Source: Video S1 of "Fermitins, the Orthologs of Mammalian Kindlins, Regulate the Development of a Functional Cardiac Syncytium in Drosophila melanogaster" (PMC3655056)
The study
Fermitin 1 and Fermitin 2 are the two Drosophila relatives of mammalian Kindlin-2, a protein that works with integrins in cell adhesion. The authors reduce their expression in heart muscle cells by RNAi, or use a Fit1 mutant, and examine the structure and movement of the adult heart.

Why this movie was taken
It is the w1118 control for the heart function measurements, to be compared with movies of RNAi flies. The method used females 5-7 days old. The ventral abdomen is cut open in artificial haemolymph to expose the heart, which lines the dorsal cuticle, and the heart is filmed over body segments A2 and A3. Single greyscale videomicroscopy view; no fluorescent marker is mentioned, so brightness does not report a protein. Nothing is labelled in the frames, and the orientation is not stated for this movie. 300 frames covering about 10 s (about 0.03 s per frame). No scale bar or printed clock.

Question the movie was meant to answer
How does the exposed heart of a control fly move over time, in rate, width and coordination between regions?

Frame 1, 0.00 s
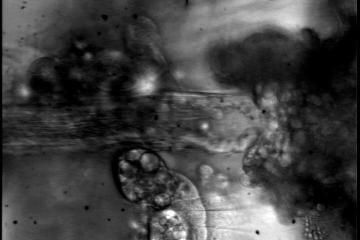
The adult fly heart is a muscular tube that pumps haemolymph, here exposed in the opened abdomen and running lengthwise through the view between two roughly parallel walls. Its wall is a single layer of paired cardiomyocytes whose mainly circular myofibrils narrow the lumen when they shorten. Haemolymph normally enters through valved ostia and is driven mainly toward the head, although adult hearts can reverse direction. The beat is myogenic, so the isolated heart can keep its rhythm in artificial haemolymph. The fine lengthwise striations over one half of the tube are probably the ventral longitudinal muscle, a layer over the ventral face of the tube thought to be modified skeletal rather than cardiac muscle (PMC10744189). The smooth oval cell close to one wall is probably a pericardial nephrocyte. The large rounded cell packed with refractile spheres on the other side could be a nephrocyte or a lipid-filled fat-body cell, and the dark masses are likely leftover fat body or other tissue.

Integrins anchor myofibrils to the matrix and to neighbouring cells, and Fermitins are expected to support that anchorage. This control, with Fermitins intact, sets the reference for rate, width and coordination.

At this moment the less striated half, which I call the open end, has straight, crisp walls with a clear space between them. A visible lumen alone does not mean relaxation: the phase cannot be read until the walls have moved.

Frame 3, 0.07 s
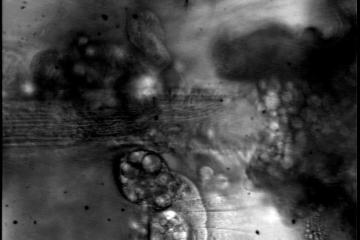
The heart is relaxing and widening, within two frames of the start. At the end where darker tissue overlies it, the dark mass on one side moves outward while the tissue along the opposite wall moves the other way, and the clear zone between them grows as the small bright body shifts toward that second wall. Opposite displacement of the two sides fits dilation better than sliding of the whole preparation, so the opening frame was probably near the contracted state.

The striated end is opening too: the tissue along its two margins moves apart, each side outward, over the same two frames. The crisp wall lines fade as it does so, so the heart probably also moves in depth, and I would not put a width on that end from those lines. Underneath, cardiomyocytes are probably removing calcium and releasing their myofibrils, while elastic attachments pull the tube open. The large sphere-filled cell settles slightly away from the tube, by far less than the wall itself, consistent with passive tethering. A later return swing is needed to confirm the phase.

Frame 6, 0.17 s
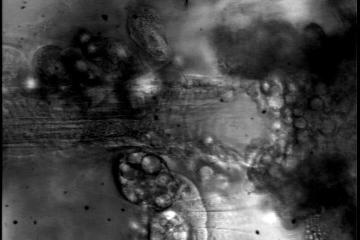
The heart finishes most of its widening and settles toward a relaxed, filled state, which strengthens the dilation reading. At the end beside the dark tissue, the clear zone continues to enlarge: the bright body along one wall moves farther outward as the opposite margin and overlying dark mass draw away. Most of this happens by 0.13 s, with very little further displacement by 0.17 s. That slowing fits elastic recoil: as cardiomyocytes clear calcium and crossbridges detach, suspensory attachments probably pull the wall out until its own stiffness balances them.

The striated end does the same over the same frames, its two margins continuing to part and then slowing. It is therefore in the same phase, without an obvious lag, though movement in depth still prevents a reliable width there. Sharper tissue along the open end's margin also suggests a shift in depth. The large sphere-filled cell shifts only slightly, away from the tube and then to rest, so the whole preparation is not sliding. No contraction has yet been seen, so rate remains unknown.

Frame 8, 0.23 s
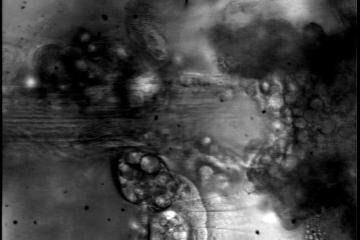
The heart stays wide, still relaxed and filled, but a lengthwise pull is starting. At 0.20 s its open end is fully wide and faint crosswise bands in the wall probably mark circular cardiomyocyte myofibrils. By 0.23 s the two margins hold their separation, yet the small bright body has slipped along the tube toward the striated end instead of inward. The sphere-filled cell beside the tube drifts the same way, so the heart seems to be tugging on its attached tissue.

The wall texture changes with this movement. The crosswise bands and the grain of the oval cell beside the tube fade into lengthwise streaks, and the striated end loses fine crosswise detail while keeping its lengthwise lines. That is what tissue sliding lengthwise during the exposure would produce, so I would not read it as longitudinal fibres rising into view.

This tug could be the first pull of a contraction, from the heart or from the ventral longitudinal muscle, or simply movement of the relaxed heart within its attachments. No inward swing has followed yet, so neither rate nor direction of the beat can be read.

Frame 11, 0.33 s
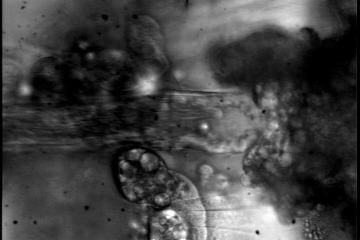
The heart contracts, giving the first clear inward swing. At 0.27 s its open end is still wide, but the bright body beside the striated end has already made most of its lengthwise shift, away from the open end. By 0.30 s both margins of the open end have closed in, narrowing the tube by roughly a third, and it narrows little more by 0.33 s. The small bright body and the attached dark mass are drawn inward too. Calcium release has probably activated the circular myofibrils almost together, and integrin-based anchorage would carry their pull to the matrix and neighbouring cells.

Both margins of the striated end move toward the tube's midline over the same frames, so the narrowing itself shows no lag between regions that can be resolved here, and beat direction stays open. The sphere-filled cell is drawn only slightly toward the tube, opposite in direction to the dark mass across from it, which rules out whole-preparation drift.

Crisp, parallel wall lines return as in the opening frame, so that frame was near full contraction. One cycle would then take about 0.3 s, a provisional estimate until more beats are seen. The lengthwise tug that began at 0.23 s came before any narrowing, so it may be the first mechanical sign of the beat.

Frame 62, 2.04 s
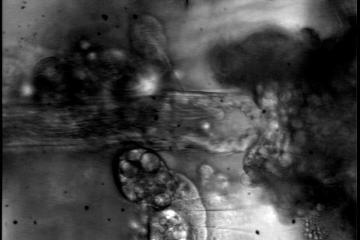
The heart keeps a steady, complete beat. Its contracted state at 2.04 s nearly matches that at 0.33 s, with the margins, small bright body and dark mass back in almost the same places, so I see no change in contracted width or displacement of the preparation. Five beats fill the gap at about 0.34 s each, or roughly three per second. One of them, near 0.93 s, comes about 0.04 s early, but it also lacks the usual intermediate step of contraction, so a lost frame is more likely than a premature beat.

The tube widens mostly between 1.71 and 1.81 s, stays wide until 1.94 s, then narrows by 2.01 s. Both fast phases fit prompt calcium release and removal in the cardiomyocytes, with elastic attachments probably aiding the reopening.

At 1.94 s the tube is still wide, but the tissue at both ends has started to shift lengthwise, and the crosswise, probably circular, myofibrils blur along that direction. This repeats the tug of 0.23 s, so it belongs to the cycle and precedes narrowing. Because the open end, the striated end and the neighbouring cell all share it, it does not by itself show where contraction starts or which way the beat runs.

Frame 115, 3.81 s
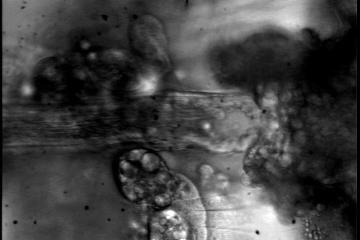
The heart keeps its beat without visible fatigue. At 3.81 s the contracted tube is almost the same as at 2.04 s: margins, small bright body and tethered dark mass are all back in place, as is the neighbouring sphere-filled cell. The cardiomyocytes therefore still shorten to the same endpoint, with no sign here of a growing resting contracture or slipping attachments.

The tube starts to open at 3.51 s, is wide by 3.61 s and holds that width through 3.71 s, with the faint crosswise, probably circular, myofibrils visible again at first. It is already partway inward at 3.75 s and narrow by 3.78 s. Five beats since 2.04 s would give about 0.35 s each, or just under three per second.

At 3.71 s, while the tube is still wide, its tissue is again being drawn lengthwise toward the striated end, and early in opening it slides back. The lengthwise tug is therefore a regular part of each beat rather than a chance shift of the preparation. The inward movement of the two regions still falls together within about a frame, so beat direction stays unresolved.

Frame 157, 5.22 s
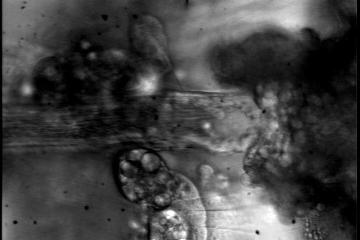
The heart keeps its beat and its contracted width while something briefly tugs it lengthwise. Over two beats, about 4.2-4.8 s, the tissue beside the striated end sits displaced away from the open end by about a quarter of its normal lengthwise excursion, opens less far outward at 4.3 s, and is drawn farther inward at 4.5 s. The open end shifts slightly the same way, but still widens and narrows by its usual amount, and no beat is missed. By 4.98 s the tissue is back in place. A pull from outside the cardiac cycle, perhaps body wall or gut muscle, would fit, because cardiomyocyte shortening itself does not change.

Four beats since 3.81 s again give about 0.35 s each, and at 5.22 s the margins, small bright body and dark mass are back where they were. In the last cycle the tube opens mainly between 4.92 and 5.02 s, stays wide through 5.12 s and has closed most of the way by 5.15 s. The heart thus spends more of each cycle wide than narrow, roughly 0.20 of 0.35 s, which leaves most of the cycle for refilling.

The oval cell beside the striated end sharpens while the tube is wide and blurs as it narrows, so the beat probably moves it in depth too. No regional lag or beat direction can be resolved.

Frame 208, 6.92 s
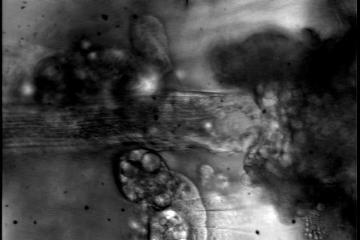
The heart keeps the same beat and returns to the same contracted state: the margins, small bright body and tethered dark mass at 6.92 s match 5.22 s. Five cycles of about 0.34 s fit this gap, so the myogenic rhythm and the endpoint of shortening still look stable, with no sign of fatigue or slipping anchorage. Opening begins at 6.59-6.62 s, and the tube stays wide from 6.69 to 6.82 s, then is narrow by 6.89 s.

The cycle is not a simple reversal. At 6.82 s the open end is still wide, but its crosswise, probably circular, myofibrils fade, and the bright body beside the striated end has made about two-thirds of its lengthwise shift and only about a quarter of its inward one. By 6.86 s the open end has nearly finished narrowing, while that body is still moving inward. The first pull therefore is lengthwise, and the inward movement of the striated end does not lead that of the open end. The lengthwise pull could come from heart contraction outside the view or from the ventral longitudinal muscle, and beat direction remains unresolved.

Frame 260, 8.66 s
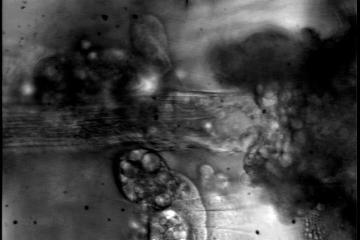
The heart keeps its rhythm and its shortening. At 8.66 s the margins, small bright body and tethered dark mass are back where they were at 6.92 s, and five beats of about 0.35 s fill the gap, still just under three per second. The control cardiomyocytes therefore show no visible fatigue, contracture or slipping of their attachments.

In this cycle the tube widens quickly from 8.33 s, is wide by 8.43 s, holds through 8.53 s, and is narrow by 8.63 s. At 8.56 s the open end is still wide, but its circular bands fade and the bright body farthest along the striated end has made more than half of its lengthwise shift, away from the open end, and little of its inward one. It also regains most of its lengthwise position early in opening, by 8.36 s.

This repeats the 6.82 s sequence, so an early lengthwise pull is a consistent feature. The open end's small bright body and the sphere-filled cell slide the same way by 8.56 s, so the pull is shared along the heart. When narrowing follows, the striated end does not go first: at 8.60 s the open end is already nearly closed and the striated end less so. That argues against the circular muscle of the striated end contracting first, and leaves ventral longitudinal muscle, or pulling from outside the view, as possible sources.

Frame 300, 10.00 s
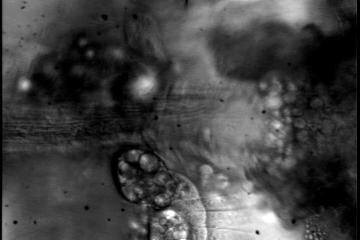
The heart is entering another contraction as the recording ends. At 10.00 s the open end is still wider than at 8.66 s and its dark mass remains near its outward position, but the small bright body has already come about halfway inward and the wall blurs as it moves. Cardiomyocyte calcium is probably rising, with the circular myofibrils not yet fully shortened.

The last full contraction, at 9.70 s, matches 8.66 s. Three beats of about 0.35 s fit that gap, so the rate holds just under three per second, without fatigue or contracture. The tube opens between about 9.77 and 9.83 s and stays wide through 9.97 s.

The lengthwise pull again comes first: by 10.00 s the bright body beside the striated end has nearly completed its lengthwise shift but little more than a third of its inward one, and on opening it recovers lengthwise first. Its inward movement is no further along than that of the open end. The order is now consistent, lengthwise then narrowing, with the two regions narrowing together. Longitudinal muscle or a contraction outside the view could pull first, and beat direction stays unproven.

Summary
The fly heart is a myogenic tube whose circular myofibrils narrow the lumen. Elastic attachments and wall recoil probably reopen it as the cardiomyocytes clear calcium. It began near full contraction at 0.00 s, was wide by 0.17-0.23 s and had narrowed again by 0.30-0.33 s. Each cycle has a fairly quick opening that tails off, a wide phase and a faster closing. The heart is wide for about 0.20 s of each 0.35 s cycle. It completed 28 cycles with no missed beat, averaging 0.347 s each.

The open end returned to nearly the same contracted and relaxed positions in every beat, so I saw no fatigue, resting contracture or slipping anchorage. Around 4.2-4.8 s the tissue beside the striated end was displaced lengthwise for two beats, with a similar displacement in the first 0.3 s, but rhythm and open-end excursion continued unchanged. The heart was entering another contraction at 10.00 s. The large sphere-filled cell beside it was drawn slightly toward the tube with each beat and did not drift.

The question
The movie answers this partly. Rate is clear: about 2.9 beats per second, regular to within about a frame. The one short cycle, ending near 0.93 s, lacks an intermediate step and is probably a lost frame. Two other controls from the same paper show about 20 cycles in the same number of frames, so this heart would be a fast one if the frame rates match.

Width is clear only in relative terms at the open end, where contraction narrows the tube by roughly a third (0.23 against 0.33 s) to a repeatable endpoint (2.04 and 6.92 s). The striated end also narrows, both its margins moving inward, but movement in depth prevents a reliable amount. There is no scale bar.

Both regions beat once per cycle, and their inward movements agree within about half a frame. A lengthwise pull toward the striated end comes first in each beat, but beat direction is unresolved. A control alone cannot show what Fermitins contribute.

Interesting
1. Around 4.2-4.8 s, tissue beside the striated end is shifted lengthwise by about a quarter of its normal excursion for two beats. One beat looks dim in the kymograph only because the bright body has slid off the sampled line; its own brightness is unchanged. A slower muscle, perhaps body wall or gut, may be tugging on the heart. I am confident of the displacement, not its source. Longer recordings with labelled longitudinal muscle, or with the gut removed, would test this.

2. The heart is pulled lengthwise before it narrows (6.82, 8.56 and 10.00 s, and throughout): tissue beside the striated end reaches half its lengthwise shift about 20 ms before the open end is half closed, and slides back about 50 ms before it is half open. Its inward movement does not lead. This argues against circular muscle at the striated end contracting first, and fits ventral longitudinal muscle pulling first or activation outside the view. I am confident of the order and unsure of the cause. Faster imaging of a calcium reporter along the tube, with anatomical orientation recorded, would separate these.

3. Cycle length seems to wander, from about 0.34 s early to 0.35 s near 2-4 s, 0.34 s near 5-7 s, then 0.35 s. Five-beat averages show this for both opening and closing, so I have moderate confidence that the timing drifts. It could be slow pacemaker modulation, but uneven frame timing could mimic it; faster, minutes-long recordings at controlled temperature would test it.

